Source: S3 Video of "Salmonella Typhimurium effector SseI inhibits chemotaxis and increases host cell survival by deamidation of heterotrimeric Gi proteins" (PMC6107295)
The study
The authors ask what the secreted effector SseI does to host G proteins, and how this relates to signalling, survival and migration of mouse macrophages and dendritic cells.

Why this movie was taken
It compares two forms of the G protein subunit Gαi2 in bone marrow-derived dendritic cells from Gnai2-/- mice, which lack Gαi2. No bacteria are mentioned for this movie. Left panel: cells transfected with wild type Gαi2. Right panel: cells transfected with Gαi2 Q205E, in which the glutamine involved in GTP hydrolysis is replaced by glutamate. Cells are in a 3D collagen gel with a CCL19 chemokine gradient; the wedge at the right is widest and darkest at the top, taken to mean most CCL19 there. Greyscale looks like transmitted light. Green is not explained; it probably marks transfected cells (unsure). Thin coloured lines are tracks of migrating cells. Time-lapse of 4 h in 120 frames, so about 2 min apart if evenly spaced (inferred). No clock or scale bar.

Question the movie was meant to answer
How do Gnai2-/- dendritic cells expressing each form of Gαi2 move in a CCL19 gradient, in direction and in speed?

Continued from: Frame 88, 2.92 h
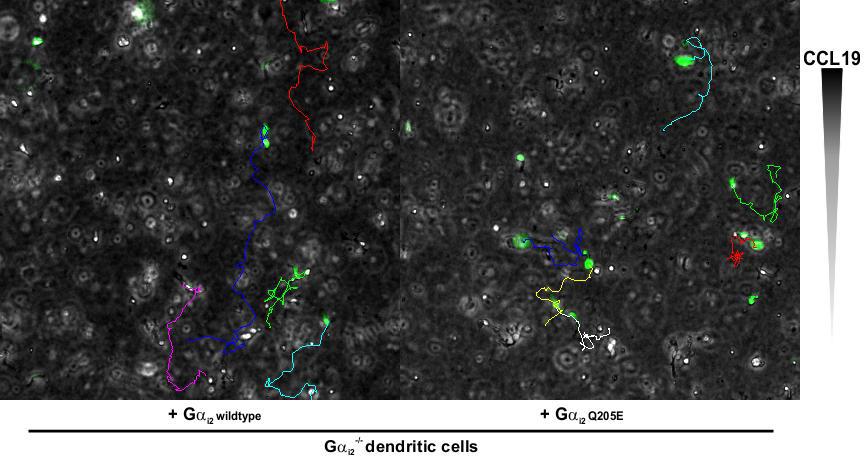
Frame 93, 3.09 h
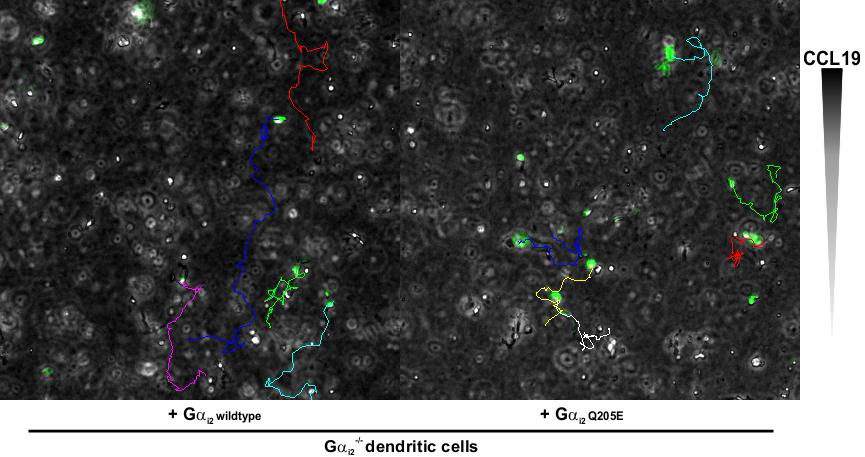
Wild-type climbing resumes, while mutants again move without a shared heading. The rounded wild-type cell draws its two lobes into one compact body as it climbs by about its own diameter, then stretches across the gradient with a sideways turn. Its pause was therefore one phase of the contractile cycle. The low-edge cell lengthens toward CCL19 and climbs about two diameters, becoming slender and fainter; the second climber stalls.

The leading Q205E cell narrows behind a broad leading end as it travels across the gradient, then opens into lobes pointing both up and down it. Its single front is probably giving way to competing ones. A weakly marked, untracked mutant rounds up and moves steadily sideways and down-gradient, which is persistence with the wrong heading, since debris in the same gel does not move with it. The lowest mutant gathers itself and shifts up-gradient, but the side one stalls after its burst. This again suggests that Q205E cells can move but rarely hold their alignment.

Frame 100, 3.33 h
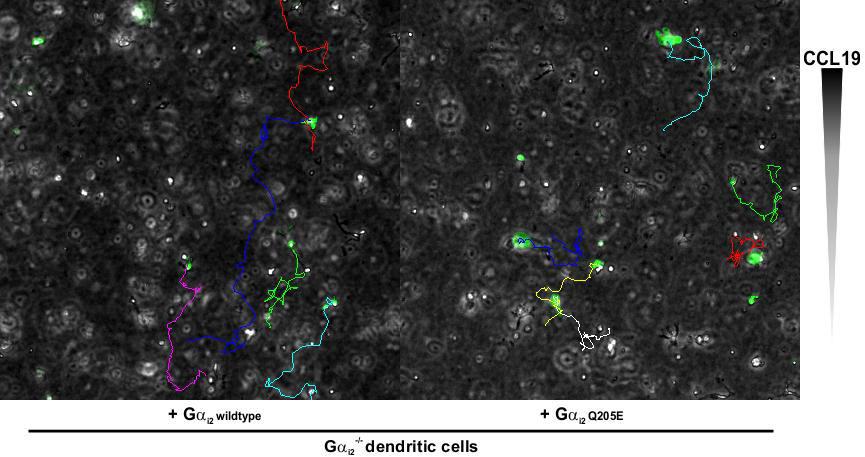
Wild-type propulsion and steering now separate in the best climber. The rounded cell runs almost straight across the gradient by about three diameters, fastest in the first half, then pauses and spreads irregularly, so even functional Gαi2 permits long detours, perhaps along easier collagen paths. The second climber finally converts reshaping into travel: it climbs mostly mid-interval, then slows as a compact body. The cell that once went down-gradient also climbs, while the low-edge cell stalls.

The leading Q205E cell resolves its competing lobes in favour of the up-gradient one: it narrows, draws up its lower part and rounds up about one body length nearer CCL19, before broadening sideways again. Competing fronts can therefore resolve correctly in the mutant. A marked mutant near the field edge, however, rounds up and drops down-gradient by more than its own diameter, and the weakly marked one continues down-gradient as it fades. The lowest mutant stays rounded for most of the interval and slips back by only about half its diameter. The other mutants gain little. Mixed headings still favour unstable steering over failed motility.

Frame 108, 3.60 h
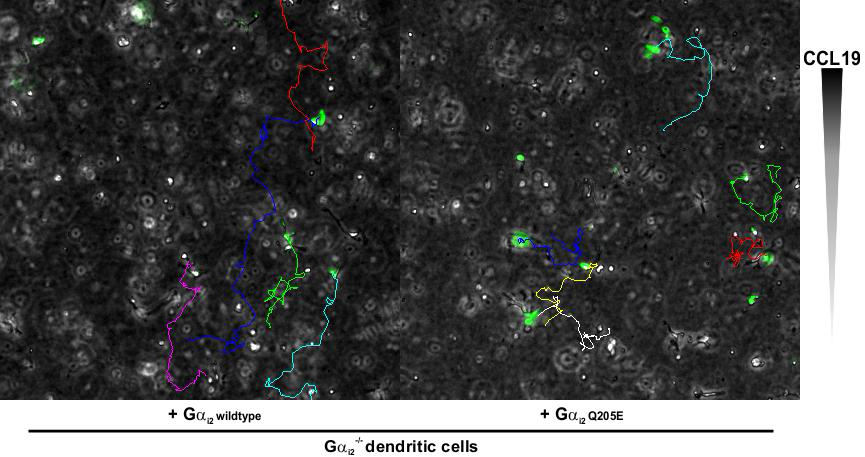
Wild-type cells still turn protrusion into climbing, but only one gains much ground. The low-edge cell repeatedly lengthens toward CCL19 and rounds up, gaining about two diameters before flattening across the gradient as it dims. The second climber shows front selection clearly: processes spread sideways from its leading end for several minutes, then give way to one thin up-gradient process, probably as actin growth concentrates there. Its body scarcely follows. The rounded cell reshapes almost in place, ending stretched up-gradient after its sideways run, while the cell that once went down-gradient fades and slips slightly back.

The leading Q205E cell gathers around an upward tip, then breaks into several marked lobes along the gradient with no useful advance; thin bridges may be too dim to see. The lowest mutant lengthens and travels obliquely down-gradient by nearly two diameters, undoing its recent climb. This reshaping during travel argues against simple gel drift and again points to intact propulsion with unstable steering. The other mutants mostly shift sideways or stall.

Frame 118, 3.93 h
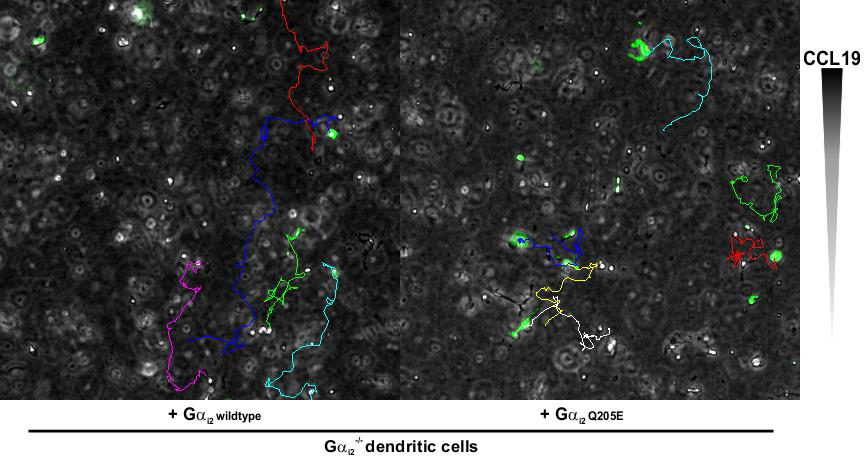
Local remodelling dominates this interval, and even the wild-type cells stop gaining net ground toward CCL19. The rounded cell moves sideways by more than its own diameter, then backs down-gradient by about one diameter and ends compact. The second climber collapses its thin process into a broad wedge, sends out several fronts and finishes pointing obliquely up-gradient, its body advancing little: fronts keep forming, but contraction rarely follows through. The low-edge cell edges sideways and up-gradient, then within the last few minutes retreats along its own path by more than its own diameter.

The leading Q205E cell gathers its lobes into one body, so they did belong to one cell, and then spreads into a curved shape further across the gradient. The lowest mutant lengthens obliquely down-gradient, while the large blurred one stays put.

Over the whole movie, the wild-type tracks climb despite detours, whereas most mutant tracks loop or turn back, the leading one and one winding track excepted. This fits Gαi2 needing to reset to hold a heading, though few cells are tracked and marker level is uncontrolled.

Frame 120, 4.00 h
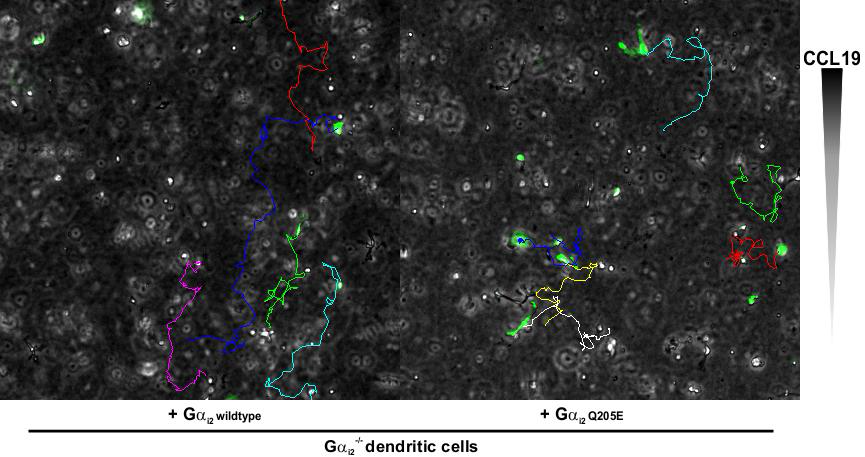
Wild-type and Q205E cells end the movie still remodelling. The rounded wild-type cell ends its recent retreat: it shifts sideways, then in the last two minutes steps toward CCL19 by about half its own diameter, so that retreat was a brief loss of heading. The second climber narrows again along the gradient with little travel. The low-edge cell dims and keeps retreating, down-gradient by about its own diameter in four minutes, so wild-type Gαi2 does not prevent a fast reversal.

The leading Q205E cell opens its curved body into separate arms, at least two pointing up-gradient, while edging across the gradient. Competing fronts thus persist even when they face CCL19. A small untracked mutant profile pulls two lobes into one compact body toward its low-CCL19 end, probably by contraction, while the round mutant near the field edge shifts slightly sideways and up-gradient.

Q205E cells therefore keep protrusion and contraction, but their tracks suggest poorer sustained alignment. Whether slow GTP hydrolysis causes this cannot be read from movement alone, and speed needs measuring across more cells.

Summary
Dendritic cells steer when CCR7 senses CCL19 through Gi: actin builds a front, and actomyosin contraction brings up the rear. Gαi2 hydrolyses GTP to reset the switch, which Q205E should impair. At 0 h most marked cells are compact, and early headings are mixed. By 1.08 h all four tracked wild-type cells gain ground toward CCL19, with later detours. The slender one leaves the field on the high-CCL19 side at about 2.4 h. The rounded one climbs from about 1.0 to 2.7 h, then runs across the gradient from about 3.1 h. The low-edge cell makes no headway for more than an hour before climbing, and retreats at the end.

Q205E cells extend, contract and polarise throughout. The leading one climbs for the first two hours, about as far as the slender wild-type cell in that time, then turns back and travels across the gradient by 2.92 h. Most others loop, move sideways or reverse. At 4.00 h all five wild-type tracks end nearer CCL19, by roughly 24 to 54% of the field height. Among six mutant tracks, only the leading cell (about 20%) and one winding track (about 16%) show clear net gains. Debris stays in place, so the gel does not drift.

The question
The movie answers direction better than speed. Wild-type cells turn roughly half of their path into net movement toward CCL19, the two climbing mutants about a third, and the others almost none. The 1.85, 2.92 and 4.00 h frames show this best. Path speeds overlap: about 12 to 29% of the field height per hour for wild type and 10 to 17% for Q205E, sampled every 10 min, with the two fastest travellers wild type. There is no scale bar, few cells are tracked, tracks differ in duration, marker level is uncontrolled, and there is no gradient-free or untransfected tracked control. Impaired GTP hydrolysis fits but is not shown. In other work, neutrophils whose Gαi2 cannot be switched off by RGS proteins also move but with a poor sense of direction (PMC8202015).

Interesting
1. The best wild-type climber moves mostly rounded, without a visible long arm (1.85–2.69 h). It may rely on contractile squeezing or blebs. I am moderately sure of the shape but unsure of the mechanism. Imaging F-actin and myosin in 3D, with and without ROCK or Arp2/3 inhibition, would test it.

2. The leading Q205E cell repeatedly splits its front, even when arms face CCL19 (1.41, 3.60, 4.00 h), and around 2.3–2.5 h it holds a long arm toward CCL19 without following it. Prolonged Gαi2 activity could spread signalling among competing fronts. Confidence in the behaviour is good for this cell and low for the cause. A Rac or PI3K biosensor, with matched expression and a GTPase-deficient Q205L comparison, would help.

3. That mutant turns aside after climbing, and the rounded wild-type cell also leaves its climb around 3.1 h. Local CCL19 could saturate or desensitise CCR7, or collagen could offer easier paths. I have low confidence, since another wild-type cell passed through. Measuring the gradient and collagen fibres, and reversing the gradient, would separate these.

